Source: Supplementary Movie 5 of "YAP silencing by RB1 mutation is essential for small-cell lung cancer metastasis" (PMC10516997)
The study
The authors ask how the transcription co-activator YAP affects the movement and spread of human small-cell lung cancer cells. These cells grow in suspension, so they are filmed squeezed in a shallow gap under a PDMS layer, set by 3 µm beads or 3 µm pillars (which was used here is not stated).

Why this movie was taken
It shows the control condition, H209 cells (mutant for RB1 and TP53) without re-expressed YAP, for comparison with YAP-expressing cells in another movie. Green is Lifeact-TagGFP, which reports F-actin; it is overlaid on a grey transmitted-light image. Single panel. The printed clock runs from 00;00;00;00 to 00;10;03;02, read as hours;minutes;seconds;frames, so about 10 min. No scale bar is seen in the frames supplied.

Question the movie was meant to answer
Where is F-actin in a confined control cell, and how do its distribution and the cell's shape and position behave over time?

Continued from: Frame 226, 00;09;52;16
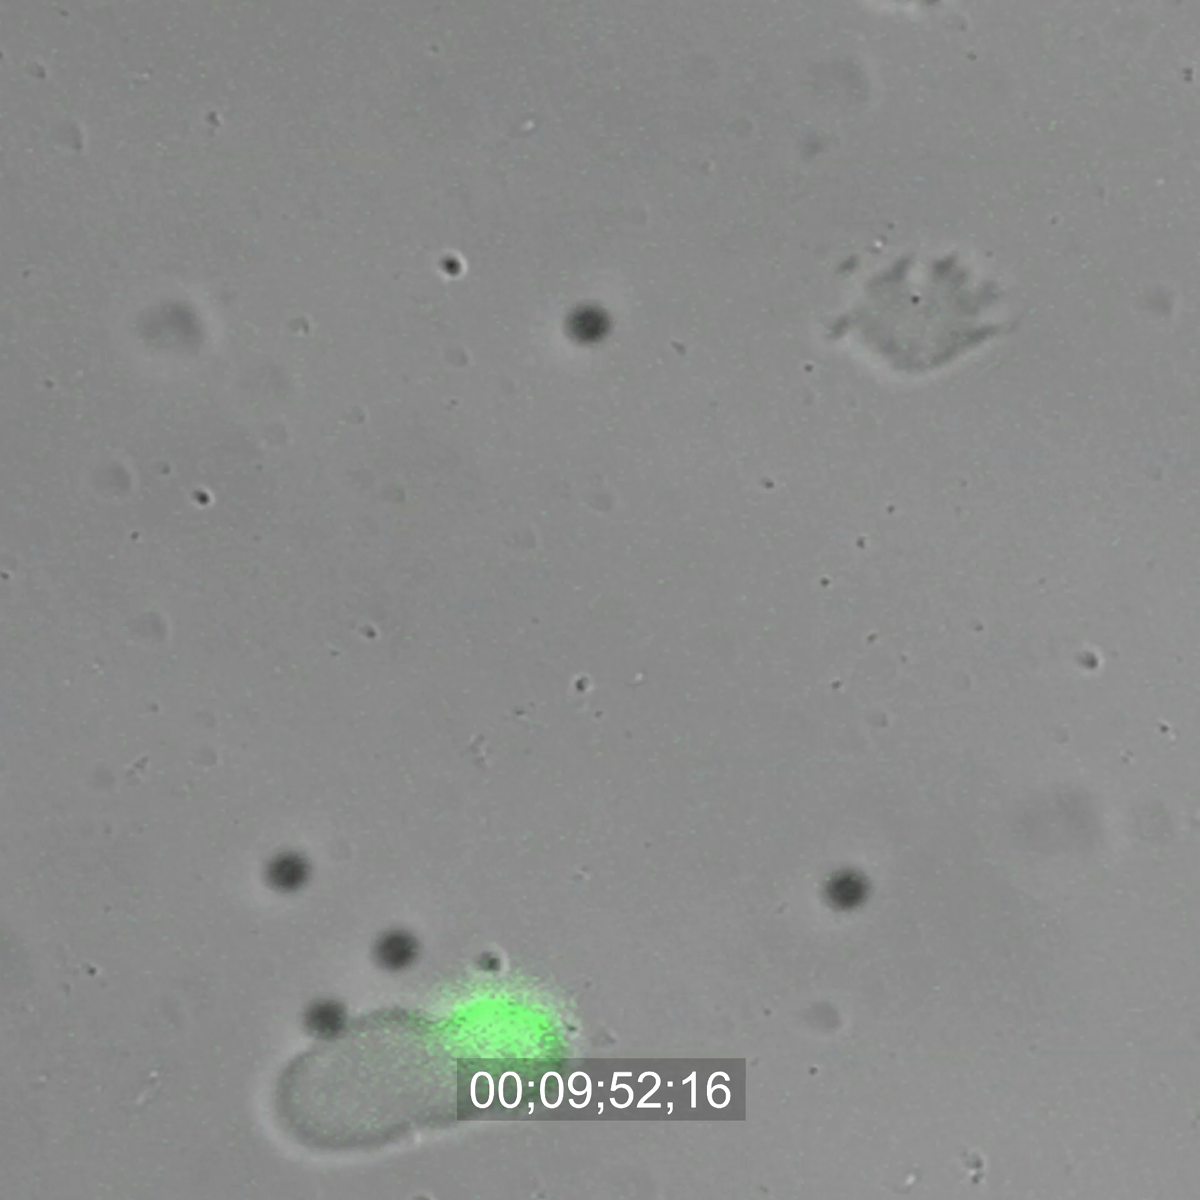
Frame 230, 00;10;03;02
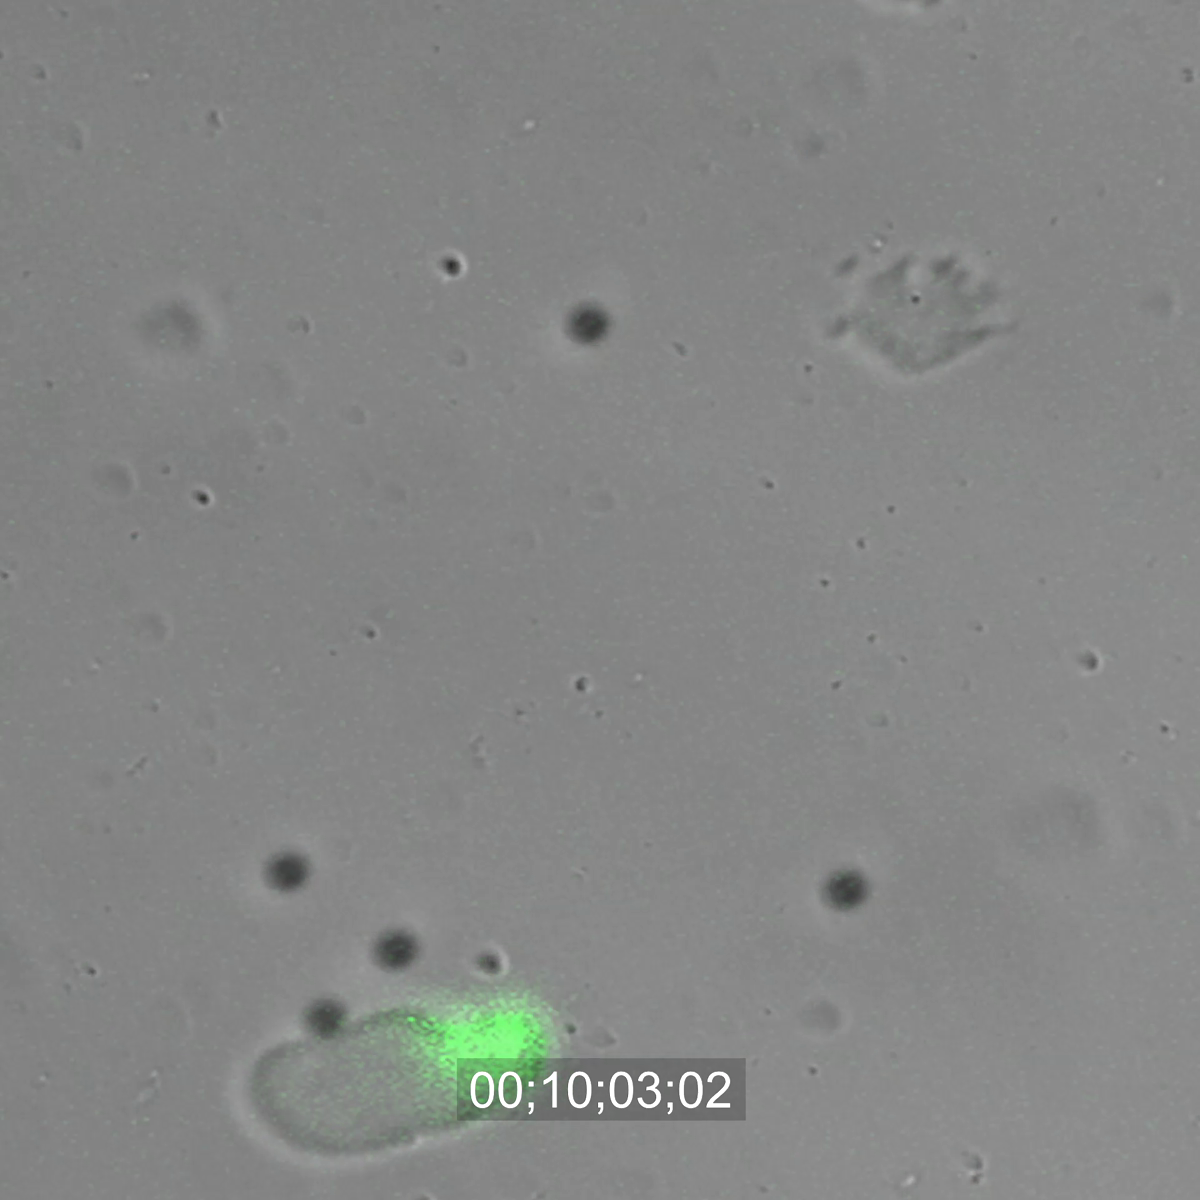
The control cell ends the movie still migrating, with one smooth bleb leading and its F-actin pole pulling in behind. The Lifeact-poor front advances nearly 2 µm in 10.5 s (if the beads are 3 µm), about 10 µm/min and close to its early speed, while the rear edge draws in by about 1 µm. The front slides past the pinned bead without opening a new bud. The shoulder behind the bead stays nearly fixed as the cell passes, and in the last frame Lifeact reaches forward along it. That fits cortex gripping the walls and carrying actin rearward in the cell's own frame, but one frame cannot exclude local assembly.

Over ten minutes, this control cell keeps a single actin-rich rear pole that relocates around the cortex, while short-lived, probably pressure-driven blebs steer it. Migration in this cell therefore needs no re-expressed YAP; whether YAP changes it requires the companion movie.

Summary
This confined H209 cell without re-expressed YAP moves with a smooth, Lifeact-poor front and a single F-actin-rich pole behind. Contraction at that pole probably pressurizes the cytoplasm and inflates blebs where the membrane–cortex link is weak, while cortex gripping the walls carries actin rearward, as measured in other confined bleb-migrating cells (PMC4328143, PMC8253594). Pressure, myosin and flow were not measured here. The cell is polarized at the start and its F-actin pole averages about 12 µm/min over the movie (if the beads are 3 µm). New blebs turn it at about 2 min, 3 min, 4 min 26 s and 5 min; by 5 min 52 s the F-actin pole has moved round behind the new front. More buds redirect it at 6–7 min and 8 min. A bead blocks one bud at about 8 min 30 s, and the cell escapes through another by 9 min 52 s. It ends at 10 min 3 s elongated and advancing, about 70 µm from its start.

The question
The movie answers the question clearly for overall F-actin position, shape and movement, but only partly for actin dynamics. F-actin stays concentrated at the rear, as at 0 s, 3 min 35 s, 7 min 6 s and 10 min 3 s, and blebs form without a visible Lifeact-rich rim. The cell stays polarized and motile, but its shape and heading change repeatedly. The pole relocates around the cortex, most clearly from 4 min 36 s to 5 min 52 s. Saturation hides structure in much of the cap, and the clock covers part of the late cell. The mid-movie fading of the cap is largely a display effect: saturated Lifeact has less range above a brighter transmitted-light background, and much of it returns as that background darkens. One cell cannot show YAP's effect. It also shows one control behaviour among several: in the paper's unlabelled control movie some H209 cells elongate and travel, while others stay round with many small blebs.

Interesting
Abandoned fronts stay nearly fixed relative to the beads and gain Lifeact as they become rear surface (6 min 6 s–7 min 6 s; about 9 min 2–26 s). Cortex gripping the walls could recycle old front into new rear; I am moderately sure. Photoactivatable actin, membrane marks and myosin inhibition would separate flow from local assembly.

The bleb site travels along the leading margin three times (2 min 51 s–3 min 6 s; 3 min 46 s–4 min 15 s; 8 min 31 s onward), the second time with no bead touching the front. A moving zone of membrane–cortex detachment could steer the cell. The shift is clear, its mechanism uncertain; fast imaging of membrane, actin and ezrin, plus local laser detachment, would test it.

The cell body passes over at least three particles without displacing them (about 6 min 11 s–7 min 40 s, 7 min 11 s–8 min 57 s and 8 min 2 s–9 min 44 s). It may slide with little traction, or the particles may be firmly stuck or embedded in a wall; I am unsure which. Loosely bound beads, wall coatings of different friction and traction measurements would help.

